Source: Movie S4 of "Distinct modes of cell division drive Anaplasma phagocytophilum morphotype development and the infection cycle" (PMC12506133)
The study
A. phagocytophilum is a bacterium that lives inside host cells, in a membrane-bound vacuole called the ApV. It has two forms: a larger replicating reticulate cell (RC, about 1-2 µm) and a smaller infectious dense-cored form (DC, about 0.5 µm). The authors follow bacterial growth, change of form and release, and test what cell division does in them.

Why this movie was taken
It is one of four live recordings made to follow individual vacuoles. Host cells are RF/6A monkey choroidal endothelial cells, infected synchronously; no drug treatment is stated. Imaging is transmitted-light phase at 40x, with no fluorescent marker, in one grey panel of 200 by 200 pixels. Frames are 5 min apart; the series is described as 16 to 35 h post-infection, but this file's 192 frames cover only about 16 h at that rate, so its exact start and end are unsure. No clock or scale bar is visible in the frames checked.

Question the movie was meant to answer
How do individual bacterial vacuoles and their contents change over time in a living host cell, if at all, and when?

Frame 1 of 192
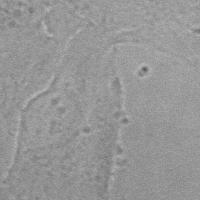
RF/6A endothelial cells here serve as living housing for *Anaplasma phagocytophilum*, an obligate intracellular bacterium that cannot grow without a host. From other work, a dense-cored form enters by endocytosis and stays in a host-derived vacuole, the ApV, which avoids fusing with lysosomes and draws lipids and nutrients from host traffic. Inside, it converts to the larger reticulate form and divides by binary fission. The ApV enlarges into a morula; between about 24 and 32 h replication ends, the progeny turn back into infectious dense-cored cells and are released [PMC9765717]. Because infection was synchronous, the recording can ask when a single vacuole grows, fuses, moves or empties.

At the start the host looks healthy: a thin, well-spread cell lies between two long, smooth margins, with no rounding or blebbing. The few soft dark spots in its interior are probably nucleoli, which would place the nucleus there, though small vacuoles cannot be excluded. Denser small bodies line its far margin, and a compact, haloed one lies beyond it; these could be small ApVs, lysosomes, lipid droplets or debris. Without a bacterial marker, and with single bacteria near the resolution limit, none can be named yet. No large, packed morula is evident, which fits a recording that starts in the growth phase, before vacuoles are full; growth over time will be the test.

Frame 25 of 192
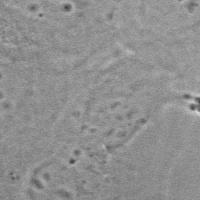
The endothelial cells are crawling and rearranging over about two hours, and this host motion dominates any visible change in the bacteria. The free margin advances steadily over the open ground throughout, thinning until it is barely visible, as expected of an actin-driven lamella. In the last half hour a second, sharper edge forms well behind it, close beside the nuclei, so the thicker part of the cell is probably drawing in, or one cell is retracting over another, while the thin front still spreads. A neighbour's nucleus moves in and settles closer to the first, so the motion is not just drift of the whole field.

The first cell's interior spots keep their arrangement within an oval outline as it travels, which strengthens the nucleolus reading; the neighbour's many small spots are probably nucleoli or condensed chromatin too. Granules around the nuclei become clear and then fade, but focus also varies, so this is not evidence of vacuoles forming or emptying. They could be mitochondria, lysosomes or small ApVs.

No body can be followed enlarging into a morula. Two hours may be too short for this slow-growing bacterium to fill a vacuole visibly.

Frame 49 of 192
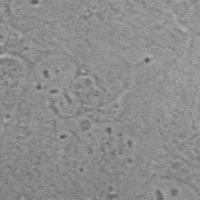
The clearest candidates so far for bacterial vacuoles now lie close to the neighbour's many-spotted nucleus, the first cell's nucleus having passed out of view. One is a rounded, mottled body with a bright rim; the other is a smoother grey disc nearby. Both can be traced, faintly at first, over about the last 40 minutes, so they are probably real organelles rather than passing ripples. In other work, ApVs gather near the nucleus, where microtubules and Golgi traffic supply lipids. A mottled interior would fit several packed bacteria or several small vacuoles lying together, but lysosomes or host vacuoles could look similar. Sharper focus may also have revealed them, so their appearance does not date their formation or prove growth.

The host remains motile: a neighbour's thick process sweeps toward the nucleus and is gone within about an hour, while a beaded thread, probably a retraction fibre, shortens beyond the margin. The nucleus shifts and turns but keeps its probable nucleoli, and the cell stays spread, with no sign of lysis or bacterial release.

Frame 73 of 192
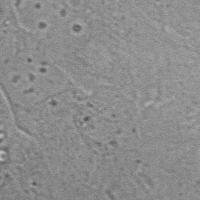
The candidate vacuoles change from within while the endothelial cell stays alive. The smooth disc beside the nucleus can be followed throughout: over the first hour its uniform interior breaks into separate dark grains, and by about 100 minutes it is a coarse, high-contrast cluster, now looser around one dominant grain. Nearby nucleoli do not change in parallel, so whole-field focus is a poor explanation, though the disc could have tilted or moved in depth. If it is an ApV, its bacteria may have become denser or more separate, but a lysosome or multivesicular body could also turn granular. Its outline has not clearly enlarged, so division is not shown, nor is release.

The body I called one mottled vacuole now looks like a cluster of small discs. They spread apart, and one moves toward the nucleus and probably becomes the compact dark body there, perhaps repeating the same change. Host motility continues, as a neighbour's nucleus with round nucleoli moves in.

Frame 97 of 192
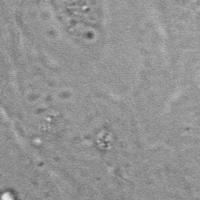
The two candidate vacuoles part ways: the larger one holds together and widens, while the smaller one breaks up. The larger regains a tight cluster within 10 minutes, so the loosening I described in the last note was probably a passing tilt or focus change. Its cluster of grains then grows by roughly a third to a half within the first hour and changes little afterwards, which fits an ApV filling with bacteria, though swelling or flattening could contribute. Its grains take a new arrangement in nearly every view, as if they shift inside a shared membrane. Division cannot be resolved.

The smaller one, close to the nucleus, repeats the earlier sequence: a rimmed disc with a dark core becomes several grains. Between about 75 and 90 minutes its round outline is lost, and separate bright grains then lie in a loose string beside the nucleus. This persists through sharply focused views, and the larger vacuole stays compact, so focus alone does not explain it. The vacuole may have opened, inside the cell or at its surface, or fallen apart into smaller ones; where the contents went is not visible.

Both stay with the same cell, but the larger lags farther from the nucleus late on, probably through host transport or cell stretching. A granular mass also arrives beside a neighbour's nucleolus, perhaps another ApV or perinuclear organelles.

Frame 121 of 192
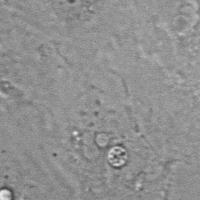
The larger candidate vacuole is now the strongest case for an ApV holding a growing bacterial colony. It widens slightly, perhaps by a tenth to a fifth, within the first 45 minutes, then holds its width for more than an hour while becoming rounder and sharply rimmed. Better focus helps reveal the rim, so swelling or upward rounding could explain this as well as bacterial growth. Fine grains give way to coarser bodies separated by dark gaps that rearrange between views, probably bacteria shifting inside one membrane; division cannot be resolved.

At least three smooth discs, side by side, become visible next to the nucleus after about an hour. The brightest approaches the larger vacuole until they nearly touch, as the nucleus also moves closer, but both outlines persist, so they have not fused. These discs resemble that vacuole's earlier smooth state and could be younger ApVs or host vacuoles.

The contents of the smaller, broken-up candidate stay as separate bright granules without a shared outline and become fewer, beside the new discs. They could be remnants of that vacuole, but nearby lysosomes or droplets would look the same.

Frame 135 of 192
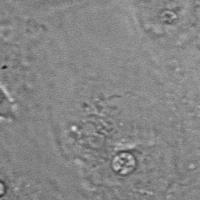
The smaller vacuole nearest the large ApV goes from smooth to granular to dispersed within about an hour, while the larger one stays intact. Over the first 15 to 35 minutes its smooth interior becomes dark grains inside a sharp rim, as the larger vacuole's did, but without any widening; this supports an ApV whose bacteria become dense or visible. Between about 50 and 60 minutes the round outline gives way to an irregular scatter of grains that is looser 10 minutes later. The vacuole may have opened, into the cytosol or at the cell surface, or flattened abruptly. The change is local: the larger vacuole stays sharp and two smooth discs beside it keep their outlines. Bacterial exit itself is not visible. This is the second small, many-grained compartment near this nucleus to come apart.

The larger vacuole dents briefly, rounds up again and ends perhaps a tenth wider, with its contents still rearranging. It moves away from its neighbour before the latter disperses, so their near contact did not lead to fusion. A faint disc in a neighbouring cell also becomes compact and granular.

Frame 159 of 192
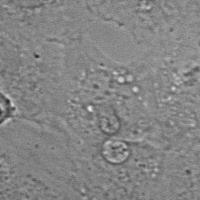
The larger probable ApV keeps expanding slowly, roughly a tenth wider over about two hours, while its round, sharp membrane holds. Its contents change from well-separated bodies to a finer network, with the darkest material near the middle by the end. More or smaller bacteria would fit, perhaps part of the RC-to-DC change, but single cells are not resolved and rotation could reshuffle the pattern.

Beside the nucleus, the pale disc below the scattered grains turns granular within about 40 minutes and widens slightly, while the scatter is lost as a separate group. This disc was already distinct beside the vacuole that dispersed, so it is probably a second ApV repeating the smooth-to-granular change rather than scattered contents regathered. It becomes a rimmed compartment with a tapering upper side. Only in the last 10 minutes or so does it come close to the larger ApV; both outlines remain, so fusion is not shown.

In the neighbouring cell, the compact granular disc is lost as a discrete body after about 30 minutes: within five minutes coarse grains lie spread around a bright patch where it was. That resembles another vacuole coming apart, but granular cytoplasm moves in there and focus sharpens, so it is less certain.

Bright droplets, probably lipid or endosomal, gather at the nuclear edge late on. The host stays spread, and no freed bacteria are recognisable.

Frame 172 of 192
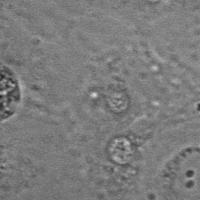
The second probable ApV, beside the nucleus, consolidates into a round, sharply rimmed compartment. Its tapering upper side disappears within about 20 minutes, and fine grains fill it by 45 minutes. This favours one vacuole maturing like its larger neighbour, perhaps as bacteria multiply, though a change of tilt could also round its outline.

The two vacuoles almost touch in the first five minutes, separate within 20 minutes and stay apart, so this close approach, like that of the now dispersed vacuole before it, ends without fusion. A bright ridge, probably a cell edge or membrane fold, lies between them; they might even sit in different overlapping cells. The larger ApV rearranges its contents but no longer clearly widens. Both look fainter at the end because focus softens, so this is not release.

Droplets string along the nuclear edge. Meanwhile a dense, granular neighbour at the field's border loses its pointed, angular outline within about 30 minutes and becomes broadly rounded, perhaps entering mitosis, detaching or dying; infection cannot be judged.

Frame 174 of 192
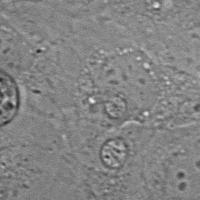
The two probable ApVs persist while their contents keep rearranging, fastest in the larger one. Within 10 minutes its mottled interior passes through curved bands to coarse bodies separated by slanting dark gaps, although its outline barely widens. That is too quick for new growth in this slow bacterium, so bacteria are probably shifting or the vacuole is turning; sharper focus also helps reveal the gaps.

The host cell's organisation is now clearer. Droplets and granules ring a smooth nucleus with probable nucleoli, and the smaller ApV sits against or over its edge. The ridge between the two vacuoles becomes a distinct arc, with granular cytoplasm on the nuclear side and smoother cytoplasm beyond. This strengthens the idea that a cell boundary separates them, which could explain why they have approached without fusing.

The rounded neighbour at the border now shows a smooth, dark rim around coarse bodies. It looks like a single vacuole, but it is far wider than the larger ApV and was an angular cell body shortly before, so a whole host cell that has rounded up is likelier than a giant ApV. No release is visible.

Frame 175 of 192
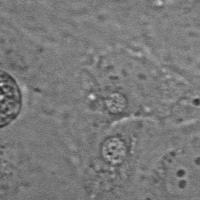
Both probable ApVs and the rounded neighbour keep their outlines while their contents take new arrangements within five minutes. In the smaller ApV, curved bands give way to fine, evenly spread grains. In the larger one, the slanting gaps break into scattered dark points, and the big rimmed cell at the border goes from coarse bodies to a denser mesh. This is far too fast for division or RC-to-DC conversion in this bacterium, so in the ApVs loosely held bacteria are probably jostling or turning past the focal plane; in the rounded cell, organelles could do the same. None clearly enlarges, fuses or releases its contents.

The arc between the two ApVs lengthens into a continuous curve without closing on either. That fits a cell edge, perhaps spreading, and further supports separate compartments or cells.

Most droplets at the nuclear edge fade while the nucleoli stay clear, which points to a shift in focal depth; the droplet gathering I reported earlier may therefore have been partly a focus effect.

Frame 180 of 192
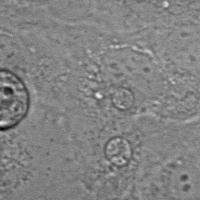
The two probable ApVs stay intact and rearrange inside, with no clear growth. In the larger one, scattered dark points give way to coarser bodies in an open network. The smaller one keeps its rim and width but becomes paler and sparser by the end; thinning of its contents is possible, but a slight change of focus is likelier than bacterial exit. It shifts together with the nucleus and an adjacent bright droplet, so host movement probably carries it.

The arc between the vacuoles breaks up within minutes and withdraws to one side, as a retracting cell edge or flattening fold would. The vacuoles move slightly apart, not together. My inference that a cell boundary keeps them from fusing is therefore weaker.

The droplets return within five minutes and then line up into a nearly continuous band at the nuclear edge, perhaps lipid droplets or mitochondria.

The rounded neighbour at the border now has a nearly perfectly circular, heavily outlined edge, about twice the width of the larger ApV. Inside, a dark patch becomes one compact body that then persists, which would fit condensed material in a rounded, possibly dying cell, though infection of it cannot be judged.

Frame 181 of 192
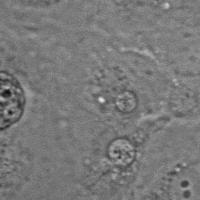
The large rimmed body at the field's border changes most: within five minutes its smooth, dark rim becomes thin and uneven, coarse material reaches its edge, and the bright patch at its lower side disappears. The main dark body persists, and a second one becomes distinct. The edge also draws back slightly while both probable ApVs shift the other way, so this is not simple field drift. A rounded cell contracting or tilting, or contents pressing against a vacuole membrane, could each explain this; nothing spills out, so rupture or release is not shown.

Both probable ApVs remain closed and scarcely change in width. The larger becomes rounder as its open network gives way to finer material with dark points, and the smaller regains contrast. That recovery supports my view that its earlier paling was focus, not bacterial exit.

Between them, the fold reappears as a short, oblique ridge, probably a mobile cell margin. The droplet band softens, at least partly through focus, so droplet loss cannot be inferred.

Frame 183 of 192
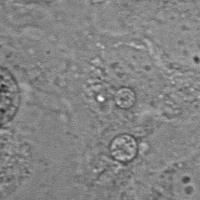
The rounded, rimmed cell at the field's border is losing its internal order. Its main dark body breaks into connected bands within five minutes, then into scattered spots, while the rim ends thin and weak, with a pale gap between it and the contents. A dying cell whose condensed material breaks up would fit, but rotation or a change of focus could also break up the pattern. The cell slides further out of view, so its size cannot be judged.

Both probable ApVs stay closed, with unchanged width and spacing. The larger one passes from fine points to coarse bodies and back to a finer mesh, again too fast for division and probably bacteria shifting. A smooth pale body, perhaps a host vesicle, becomes distinct against its outer side, without visible opening of the membrane.

The fold between them steepens and then flattens to a faint patch, behaving more like a ruffle than a stable cell boundary. Granular cytoplasm sharpens elsewhere, probably through focus.

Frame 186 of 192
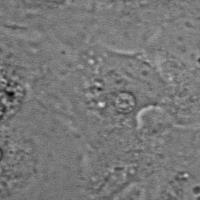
The larger probable ApV is lost abruptly: a closed, sharply rimmed compartment full of coarse bodies is gone within five minutes and does not return over the next ten. The small pale body beside it goes too, and the texture at the site drops to that of the nearby cytoplasm or below. Focus dips at the moment of loss, but the smaller ApV soon sharpens again, still round and full of shifting grains, so focus alone is a poor explanation. After hours of slow expansion, this looks like membrane rupture or expulsion of the vacuole, and is the best evidence yet for bacterial release. Unlike the small vacuoles that came apart earlier, it leaves no scattered grains behind, which would suit emptying out of the cell. In other work on RF/6A cells, mature ApVs move to the plasma membrane and release bacteria by exocytosis [PMC9765717]. No cloud of freed bacteria is visible here, so lysis, exocytosis and departure of the whole vacuole cannot be separated.

The rounded border cell loses its already thinning rim in the same five minutes, leaving a ragged mass of dark grains. That fits a dying cell breaking down, and the shared timing could be chance or a common disturbance.

The neighbouring nucleus and its nucleoli persist, so there is no general cell collapse. A curved fold appears and widens beside the smaller ApV, perhaps a ruffle or a recoiling cell edge.

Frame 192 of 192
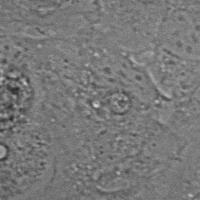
The larger probable ApV does not reappear over the last 30 minutes, while the smaller one stays closed beside the nucleus with unchanged width and shifting grains. This makes a brief loss of focus a still poorer explanation for the larger one's disappearance. No empty shell marks its site. Fine granules gradually fill it until it matches the surrounding cytoplasm, most simply host organelles moving back in; they do not form a spreading cluster, but dispersed bacteria of that size could not be told apart. Rupture, expulsion and transport out of view all remain possible.

The border mass moves further into view and looks broader, but its coarse grains stay together without the smooth rim it had as a rounded cell, as a collapsed or dying cell would. The smooth, pale round body below it could be a fluid-filled host vacuole, but nothing shows it to be an emptied ApV.

The host remains active: the arc beside the smaller ApV widens, then breaks up within about 10 minutes, while another fold sharpens along the nuclear side, probably through cortical ruffling. Nucleoli persist, so any release did not visibly destroy this cell.

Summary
*A. phagocytophilum* grows only inside a host vacuole, the ApV; in other work, reticulate cells divide there, become dense-cored cells and leave mainly between 24 and 32 h, by exocytosis [PMC9765717]. Here the endothelial hosts crawl and ruffle throughout, and no vacuole can be identified at the start. Smooth discs near a nucleus become traceable by about 4 h of recording, and several then repeat one sequence: smooth, granular, then lost or still growing. One disc turns granular at about 5 h and becomes the large, sharply rimmed probable ApV, roughly doubling in width by 15 h while its contents keep rearranging. Two smaller ones near the nucleus turn granular and come apart, at about 7.5 and 11 h; one in a neighbouring cell may do so at about 11.7 h. Another disc turns granular at about 12 h and stays closed to the end. At about 15.2 h, the large ApV disappears within one five-minute interval. A neighbour at the border, rounded up and probably dying, loses its smooth rim at the same time. The remaining ApV and the nucleoli persist to about 15.9 h, so any release was selective and spared this host cell.

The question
The movie answers partly. Individual vacuoles do change, each on its own schedule: smooth bodies become granular, may widen over hours, and may be lost suddenly. Frames 59 to 75 show the change to grains; frame 121 against frame 180 shows about a quarter more width. Frames 88 to 91 and 131 to 135 bracket the two small break-ups, and frames 183 to 184 the loss of the large ApV, which has not returned by frame 192 while its neighbour remains. This is my best evidence for individual release. However, swelling could contribute to the widening, and no freed bacteria are recognisable, so rupture, exocytosis and displacement stay open. Bacterial division and RC-to-DC conversion are unresolved. Because the start time is uncertain, these events cannot be placed exactly post-infection.

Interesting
1. ApV contents rearrange within five minutes (frames 172 to 183), perhaps because bacteria are loosely held in fluid and stirred by host motion. I am fairly confident of the rearrangement, less of its cause. Fast three-dimensional imaging of fluorescent bacteria, with and without actin or microtubule inhibitors, would separate jostling from rotation and focus.

2. Vacuoles in one cell last very differently: one small vacuole disperses within about 45 minutes of turning granular, without widening, whereas the large ApV holds its grains for about 10 h and then vanishes without a scatter. These may be two fates, break-up inside the cell and emptying outside it. My confidence is moderate for the timing, low for the fates. ApV-membrane and cytosolic damage reporters (galectin-3), with a surface-fusion marker, across many vacuoles would test it.

3. The large ApV comes very close to two different vacuoles (around frames 122 and 160) without fusing with either. They may resist fusion or lie in separate cells. Confidence is moderate that neither encounter produced fusion, low on why. Differently coloured bacterial strains, with labelled ApV and plasma membranes, would distinguish these.

